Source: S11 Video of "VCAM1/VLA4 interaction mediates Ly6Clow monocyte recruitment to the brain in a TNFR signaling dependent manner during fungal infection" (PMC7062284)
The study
The authors infect mice through the tail vein with the yeast Cryptococcus neoformans, which causes brain infection, and use intravital microscopy through a window cut in the skull of anaesthetised mice to watch white blood cells in living brain vessels. They ask which monocytes are present, which molecules are involved, and how the cells interact with the yeast and the vessels.

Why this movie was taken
Most of the imaging was done in postcapillary venules; this one looks at a capillary. The mouse is CX3CR1gfp/+, so cells using the CX3CR1 promoter, predominantly monocytes, are green. It was infected with 20 million C. neoformans 18 h earlier. There is a single panel; the blue dashed lines are presumably a drawn outline of the capillary. The small bright green spot is not identified. The printed clock, read as minutes:seconds, runs from 0 to about 16 min over 17 frames, so about 1 min apart. A white scale bar is shown; its length is not stated for this movie.

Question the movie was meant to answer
What do the position and shape of a green cell do over time within a brain capillary?

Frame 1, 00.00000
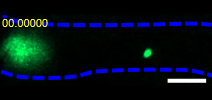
A monocyte sits inside a brain capillary, a tube of endothelial cells sealed by tight junctions that forms the blood-brain barrier. The GFP reports CX3CR1 promoter activity and fills the cytoplasm, so it outlines the cell body. In other organs, patrolling (Ly6C-low) monocytes express CX3CR1 strongly and crawl along endothelium using the integrin LFA-1 (PMC3898614), while inflammatory monocytes express less CX3CR1. In the infected brain the grip may differ: companion recordings show monocytes in venules of mice lacking the LFA-1 subunit CD11a, and most adherent monocytes leaving within minutes of VLA-4 blockade. Microglia also use the CX3CR1 promoter, but a rounded body within the drawn vessel outline, without branched processes, fits a blood cell better.

Capillaries can be narrower than a leukocyte, so monocytes must often deform to pass, and close contact with the wall can slow them. Eighteen hours after intravenous Cryptococcus, yeast may have lodged in such vessels and activated the endothelium; neither is labelled here. The movie asks whether the cell stays, crawls or changes shape.

At time zero the cell is broad and rounded, spanning much of the outlined lumen at one end of the segment, with no distinct leading protrusion. Its soft edge probably means part of it lies out of focus. One frame cannot show whether it is arrested or moving. Farther along lies a small, compact, bright body, perhaps a cell fragment or an autofluorescent particle; its identity is unknown.

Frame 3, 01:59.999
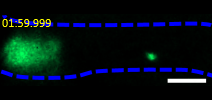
The monocyte is held in the capillary and is lengthening along it. Its front spreads steadily toward the small body, by about a quarter of a scale bar in two minutes, while the rear shifts forward only slightly, so the cell is now more oblong than round. Blood typically crosses brain capillaries at hundreds of micrometres per second, so a free cell would have been swept away; this one must be adherent or wedged.

The advancing part is dimmer than the cell body, probably because it is a thinner lobe. Actin polymerisation pushing out a broad protrusion, anchored by integrins, would fit, but flow stretching a trapped cell could look similar, and flow direction is not shown.

The small body also stays nearby, shifting back and forth. It briefly shows a small projection, then becomes dimmer and irregular. That favours something deformable, such as a cell fragment, over a rigid particle, although tumbling or a focus change could contribute.

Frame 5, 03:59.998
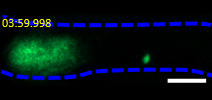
The monocyte has gone from lengthening to crawling: its front advances by a little under half a scale bar over two minutes at a fairly even pace, and its rear now clearly follows, though by only about a third as much. The cell is therefore still stretching as it moves. GFP has also evened out, with the rear dimmer and the front fuller, so cytoplasm has probably flowed into the earlier thin lobe. In other migrating leukocytes, actin growth extends the front, and myosin contraction then squeezes the body forward and helps detach the rear. A shallow indentation now separates two broad lobes, perhaps a fold in the deforming cell.

The small body shifts slightly the opposite way, toward the monocyte, as it changes from irregular to compact to elongated. These opposing movements rule out drift of the whole field and make passive carriage of both by one steady flow less likely, although the body could be tethered. Whether the monocyte is sensing it remains unknown.

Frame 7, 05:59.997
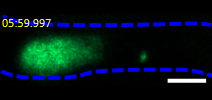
The monocyte keeps crawling and has picked up speed, now thrusting a tapered lobe into the part of the capillary where the drawn lumen narrows. Its front advances by roughly two-thirds of a scale bar in two minutes, at a fairly even pace, while the rear follows at about half that rate, so the cell is still lengthening. The rear is nonetheless moving faster than before, which suggests that adhesions there are releasing more readily as contraction draws the body along.

GFP is again bright in the body and dim in the leading lobe, and the indentation has become less distinct. Probably a thin protrusion leads while the bulk, including the stiffer nucleus, lags behind, although a change in focus could add to the contrast. The taper does not fill the drawn lumen, which favours active protrusion over moulding by the walls, but the endothelium is unlabelled.

The small body shifts slightly toward the monocyte, then stays put and dims. The gap is closing mainly because the monocyte advances.

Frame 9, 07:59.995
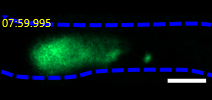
The monocyte keeps crawling into the narrower stretch, and its two ends now advance in different rhythms. The front gains about half a scale bar over two minutes, with progress in both, while the rear barely moves in the first and then jumps forward by roughly a fifth of a scale bar in the second. The cell is still slightly longer than before. Delayed rear movement would fit adhesions that hold until myosin-driven contraction frees them, although neither is labelled.

GFP has gathered into a brighter patch on one side of the leading lobe, on the side facing the small body. Cytoplasm is probably filling a thicker local protrusion there, though that part may simply have come into focus.

The small body holds still, then shifts away from the monocyte as the rear jumps. Slight tissue motion could contribute to both steps, but the monocyte moves farther, so the gap still narrows. This is compatible with pursuit but does not show it.

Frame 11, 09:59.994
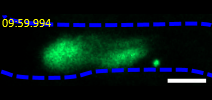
The monocyte continues to crawl and is now stretched into two thick ends joined by a dim middle. Its front advances by about two-thirds of a scale bar over two minutes at a fairly even pace. The rear gains about a third of a scale bar, a little more of it in the second minute, so the front still outpaces it and the cell lengthens further.

GFP has filled the leading lobe until its brightest part comes close to the rear body, while the region between them stays dim. Cytoplasm has probably moved forward through a thinner waist, with the rear body still to follow, though a middle section lying out of focus would look similar. The leading lobe remains brightest on the side facing the small body.

That body shifts away along the vessel in the first minute, then nearly stops, nearer the drawn wall, and becomes rounder and brighter. Tumbling, rounding up or refocusing could each explain this. The gap is now narrow, but no contact is visible.

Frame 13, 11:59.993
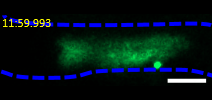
The monocyte makes its fastest advance so far, and its front passes the small body without stopping at it. The front gains about one scale bar in two minutes, most of it in the first, as a thin, dim lobe extends along the opposite side of the lumen. The rear gains only about two-fifths of a bar, also mostly early, so the cell is now its longest yet. Protrusion is still outpacing rear retraction.

GFP fades sharply in the rear body, and the waist is less distinct. Cytoplasm has probably moved forward and spread through a longer, flatter cell. A focus shift may contribute, since the small body grows brighter and larger at the same time; that also argues against simple bleaching.

The small body stays beside the wall while the monocyte's flank comes up against it, though true contact is unresolved. The leading lobe has gone by without visible engulfment or pause, which does not favour pursuit and fits crawling along the vessel, but the rest of the cell has still to pass.

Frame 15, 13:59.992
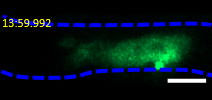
The monocyte's leading tip has nearly stopped and its rear is now catching up, so the cell shortens for the first time. The tip gains about a tenth of a scale bar or less in two minutes, but the edge on the small body's side fills forward by about a third of a bar or more, so the tapered front becomes blunter. The main rear mass moves up by roughly a third of a scale bar, more in the second minute. A faint patch stays behind it on one side, probably a thin tail still attached to the endothelium.

GFP drains from the rear and builds up at the front, first shifting forward past the small body and then brightening there. Cytoplasm is probably being squeezed into the leading lobe by rear contraction, although a tilt in focus could add to the contrast.

The small body stays by the wall and turns angular as a bright bridge of the monocyte's signal reaches it, with a dark notch just behind. This suggests contact, perhaps adhesion, but overlap in depth could look the same, and engulfment is not shown. The tip has come to rest most of a scale bar beyond the body, with the cell's flank beside it.

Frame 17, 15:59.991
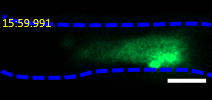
The monocyte has stopped advancing along the capillary: its leading tip holds the same position for two minutes. The dim corner of the front on the side away from the small body fades slightly, while the edge on the body's side still fills forward by up to about a fifth of a scale bar, so the front becomes almost square. The faint tail patch stays put, and the main rear signal moves up only slightly as it fades, so the cell shortens a little more from the rear alone. A pause in actin-driven protrusion at the tip while contraction continues behind would fit, although loss of dim signal or focus at the rear could exaggerate the shortening.

GFP gathers into a compact bright patch in the leading lobe as the rear fades further, probably where cytoplasm is piling into a thicker region. The bright bridge between this patch and the small body persists and strengthens. The body grows larger and oval, then shifts slightly backward although the front does not. The earlier notch has filled in. This strengthens the case for contact, perhaps a tether, but overlap in depth remains possible and uptake is not shown.

Over 16 minutes, the monocyte crawled, stretched and then stalled with its front just beyond this body and its flank against it, without visibly leaving the capillary.

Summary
A GFP-positive cell, probably a monocyte, crawls along a brain capillary by extending its front before its rear follows. Persistence and slow progress imply adhesion or wedging, since capillary blood flow would normally sweep a free cell away. In other leukocytes, integrins provide grip, actin pushes the front and myosin retracts the rear; none is labelled here.

The cell is rounded at 0 min and oblong by 4 min. By 8 min it has a tapered lobe in the narrower stretch, and by 12 min it spans over three scale bars, with a rear body, now dimming, and a long forward part. Its front has then advanced about three and a half bars (0.3 bar per minute on average), its rear about one and a half. From 12 to 16 min the leading tip stalls without drawing back, the front fills out and becomes blunt on the small body's side, and the main rear mass catches up, so the cell shortens. GFP fades behind and concentrates ahead while the total signal stays roughly level from 8 min, which favours redistribution over bleaching, although focus may contribute. The cell ends with its flank beside the small body, with apparent contact but no demonstrated uptake.

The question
The cell moves along the capillary within its drawn outline and changes from rounded to strongly elongated, then partly shortens. Comparing 0, 4, 8 and 12 min shows the advance and stretching; 12 and 16 min show the stall, rear catch-up and forward gathering of GFP.

The movie answers the descriptive question clearly for this one cell. It answers the mechanism only partly: uneven front and rear movement favours active crawling, but flow direction, endothelium and adhesion molecules are not shown. Initial length is uncertain because the cell touches the image edge. The movie cannot show whether infection causes this behaviour, or whether yeast is involved. In the paper's uninfected S1 movie a monocyte also moves along a venule, at about 2.5 µm per minute, so crawling alone does not require infection; that cell stays fairly round in a much wider vessel.

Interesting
1. The front outruns the rear for 12 min, then the cell shortens. Strong rear adhesion or a lagging nucleus could explain this. The sequence is clear; the cause is a guess, and two overlapping cells cannot be excluded at 12 min. Test with nuclear and membrane labels, myosin inhibition and separate blockade of VLA-4 and LFA-1; VLA-4 is the stronger candidate, since in the companion movies blocking it clears most adherent monocytes from venules within minutes, while mice lacking CD11a still show monocytes there.

2. The leading tip stalls most of a scale bar beyond the small body, and a bright bridge joins cell and body by 14 min. This could mean adhesion, a tether or early uptake; in kidney capillaries, crawling monocytes pick up particles attached to the endothelium and carry them on (PMC3898614). I am moderately confident of close apposition, but not of contact or cause. Test with labelled yeast and platelets, fast three-dimensional imaging and repeated encounters.

3. The body brightens and rounds by 12 min, as the monocyte's flank reaches it, and is oval at 16 min. It could be a deformable cell fragment, or something tumbling or changing depth. Confidence in its identity is low. Test with spectral imaging for autofluorescence, membrane and platelet markers, and uninfected controls.

